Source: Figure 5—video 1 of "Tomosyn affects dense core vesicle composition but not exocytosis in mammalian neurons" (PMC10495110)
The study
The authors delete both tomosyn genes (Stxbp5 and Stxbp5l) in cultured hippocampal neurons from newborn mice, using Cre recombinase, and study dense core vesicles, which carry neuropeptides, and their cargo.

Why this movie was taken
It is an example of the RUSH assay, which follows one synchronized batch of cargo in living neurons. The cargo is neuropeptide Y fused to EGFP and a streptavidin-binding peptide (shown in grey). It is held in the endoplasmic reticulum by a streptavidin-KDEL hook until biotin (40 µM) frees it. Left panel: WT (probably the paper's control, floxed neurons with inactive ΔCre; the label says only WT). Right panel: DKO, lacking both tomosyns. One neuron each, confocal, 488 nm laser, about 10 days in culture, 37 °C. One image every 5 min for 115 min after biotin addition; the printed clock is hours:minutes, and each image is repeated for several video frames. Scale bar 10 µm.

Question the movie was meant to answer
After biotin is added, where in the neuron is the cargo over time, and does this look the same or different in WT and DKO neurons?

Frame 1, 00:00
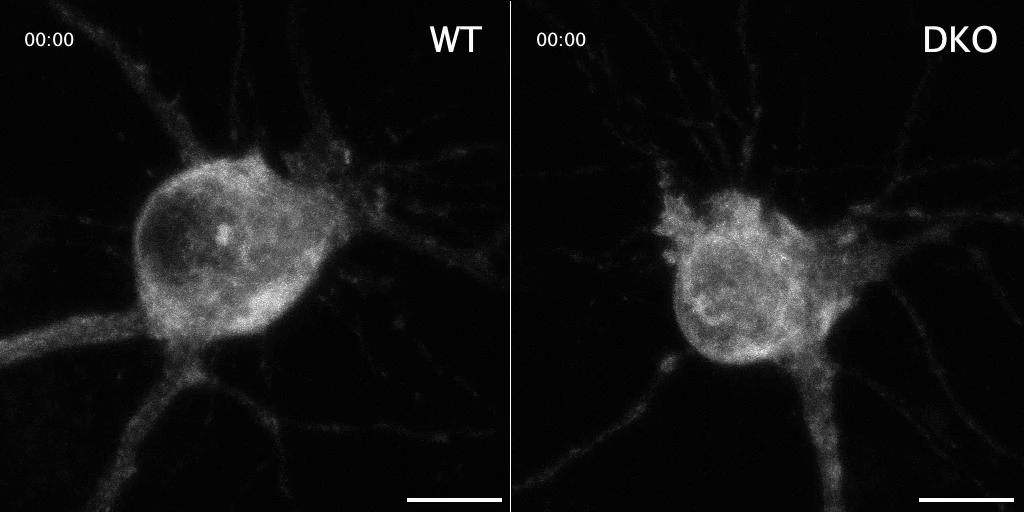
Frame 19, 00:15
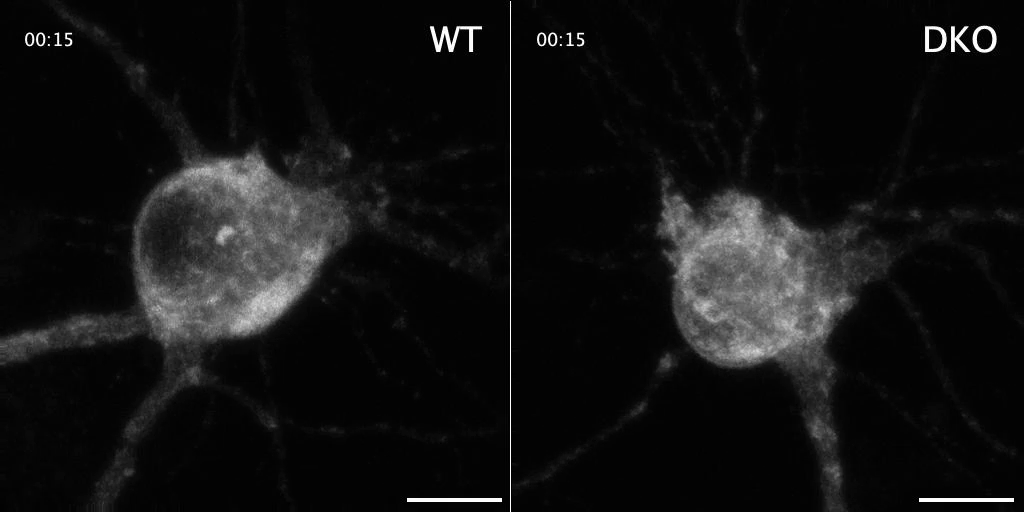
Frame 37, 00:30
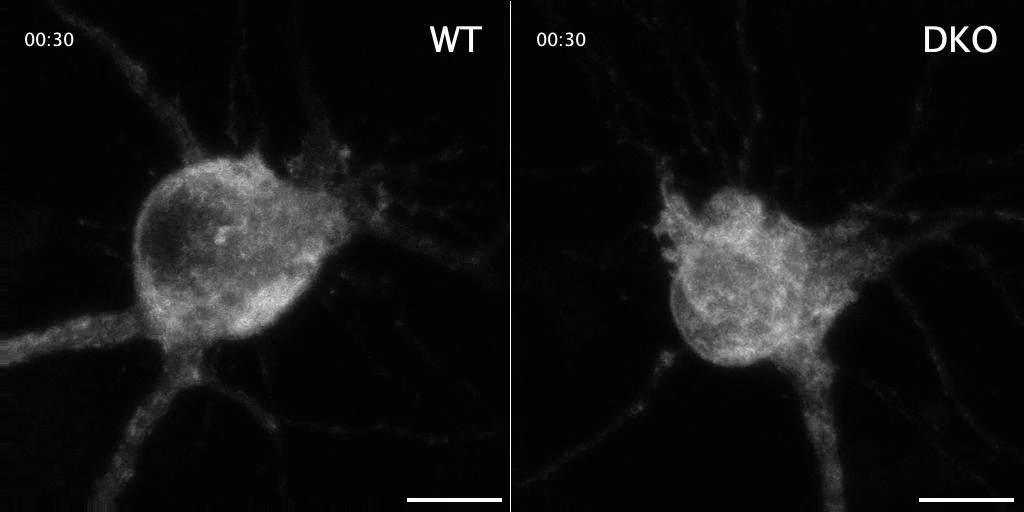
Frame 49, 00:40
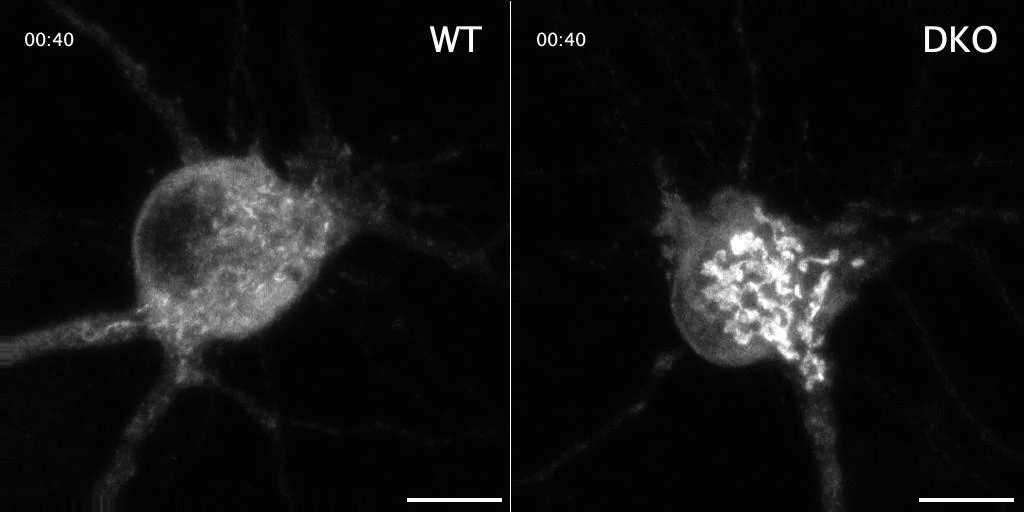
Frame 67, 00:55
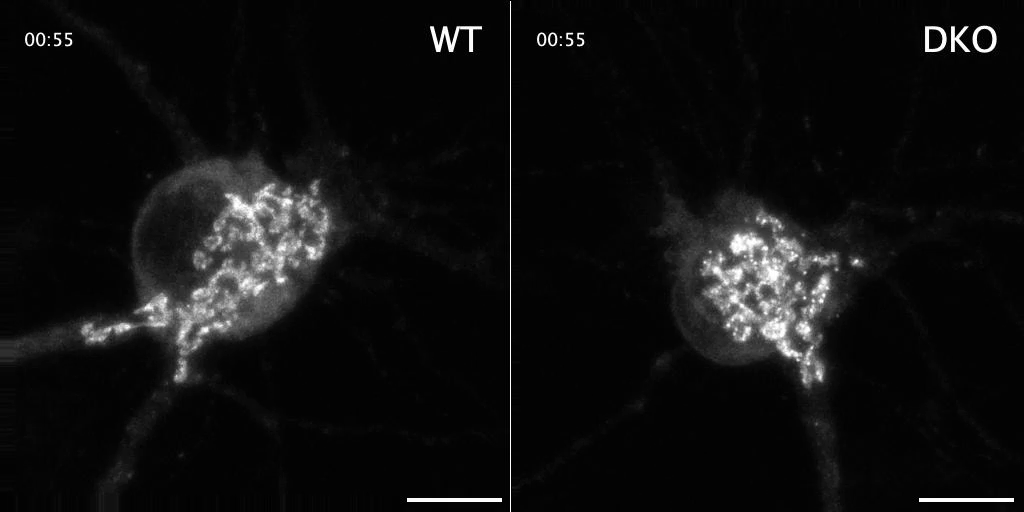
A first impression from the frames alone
Long silent lag, then near switch-like ER export. For 30 min after biotin the haze barely changes in either neuron. DKO then shows filled ribbons throughout its Golgi region within one 5 min interval (00:30 to 00:35), and WT starts within the next two. Competition at a single site should give a gradual rise. A lag followed by a jump suggests a threshold: perhaps multivalent streptavidin must lose several cargo copies before release, biotin enters the ER slowly, or exit sites must be activated. The 5 min sampling could exaggerate the sharpness. Other NPY RUSH work cited in the notes reports faster Golgi arrival.

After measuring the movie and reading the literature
Neuropeptide release waits half an hour, then starts
In both of the two neurons filmed, the labelled neuropeptide stayed put for about 30 minutes after biotin and then filled the Golgi within about 10 to 12 minutes, a delay that studies in other cells attribute to slow biotin entry, though that cause was not tested here.

What cannot be tested comes first: the movie holds one WT and one DKO neuron, with no dose series, hook stain, COPII marker or no-biotin control. It can establish the time course, not the cause.

The time course is real in 2 of 2 neurons. The neuropeptide reporter stays spread through the ER for about half an hour, then gathers on Golgi ribbons. Golgi signal above ER is flat from 0 to 25 min, with scatter about 1% of its later peak. DKO reaches 11, 60 and 91% of peak at 00:30, 00:35 and 00:40; WT reaches 5, 40 and 82% five minutes later. The 10-90% rise takes 10-12 min, so this is a sudden start, not a single switch. The ER then empties exponentially. A delay of 30 (DKO) or 36 min (WT) followed by first-order loss fits far better than immediate loss, two sequential steps, or a complex needing four independent sites freed. Delays hardly change with mask, fit range or removal of clipped pixels, and different sides of the soma start within 3-5 min of each other. One irregularity remains: DKO ER signal rises about 5% at 25 min.

The first reader's threshold idea is therefore reasonable, but which threshold is unproven. Slow biotin entry filling the hooks is the best supported: in HeLa, MDCK and HEK293T cells 40 uM biotin acts after variable delays while a permeant biotin ester acts promptly, and high-expressing HeLa cells tend to lag longer. Extending this to these neurons is inference, at about 65%. The only expression check here gave no support: the two neurons have nearly equal cargo signal but different lags. Another neuron study with the same cargo design reports arrival within minutes, so a 30 min lag should not be taken as typical. Late mixing and exit-site activation stay open.

The source paper plots a shorter average lag (10-15 min, Fig 5F) and peak times from about 20 to 65 min (Fig 5G), without discussing onset in the passages read. This pair is on the late side. Averaging neurons with different starts would make steep rises look gradual (inference).

One caution: in this single pair the DKO lead is mainly an earlier start, whereas the paper reads the earlier peak as faster filling. But DKO ER exit is also about 23% faster here, and mean onsets in Fig 5F nearly coincide, so this is a weak lead for re-analysis. Overall: a real, ordinary property of the assay, with a likely explanation already in print.

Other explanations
1. Exit-site activation or a luminal cargo-concentration threshold (about 12%). No COPII marker, so untested. Against: in other cell types methyl-ester biotin makes most cells respond promptly, so no built-in 30 min start-up is needed there.
2. Bath delivery, mixing or clock offset (about 12%). Untested; the text does not say how biotin was mixed. It could add minutes to either dish. Against as sole cause: mean onset near 15-20 min in 5F and wide peak scatter in 5G, though the scatter is pooled over dishes.
3. Four-fold streptavidin valency alone, with steady biotin (about 7%). All-of-4 sites plus export fits poorly (rms 4.4 and 4.9); an unconstrained number runs to its limit. This rejects that simple form, not valency combined with slow biotin entry.
4. Display or sampling illusion (about 4%). Lag survives in raw values, 9 mask choices and removal of clipped pixels; 5 min sampling limits how sharp the start can be said to be.
5. Gradual early leak hidden in ER haze: none above baseline scatter (1.0-1.4% of peak).

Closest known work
PMC12708715 (opened), nearest: delayed, cell-variable cargo release at 40 uM biotin, attributed to slow biotin uptake and hook filling, and largely cured by biotin methyl ester. Differs: GPI cargo; HeLa, MDCK, HEK293T. Left as new here: only that 2 neurons show a delay followed by first-order ER loss with an NPY cargo.
PMC11811055 (opened): VSVG RUSH in HeLa, 100 uM biotin; 53% of cells peak within 20 min, high expressers tend to lag longer.
PMC6109172 (opened): earlier use of this NPY construct in hippocampal neurons (DIV5, biotin plus cycloheximide); says arrival occurs 'within minutes', which goes against a general 30 min lag in neurons; its traces were not viewable.
PMC10063606 (opened): proinsulin RUSH in beta cells, 200 uM biotin, in the Golgi within 30 min.

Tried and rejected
Early dissolving of bright ER inclusions: one WT spot fades from about 88 to 44 grey levels above surround over 0-35 min, but WT and DKO peaks chosen late and followed backwards also decline. DKO peaks chosen at 0 min fall from 27.3 to 20.8 by 15 min, somewhat more than late-chosen ones do backwards, so a small effect is not excluded, only not claimed. Higher cargo signal going with longer lag: not seen (nearly equal signal, n=2). Gamma n-step model: rms 1.9 and 2.5, worse than pure delay, needs 15-19 steps. Clipping, mask choice, fit range and drift as causes: rejected.

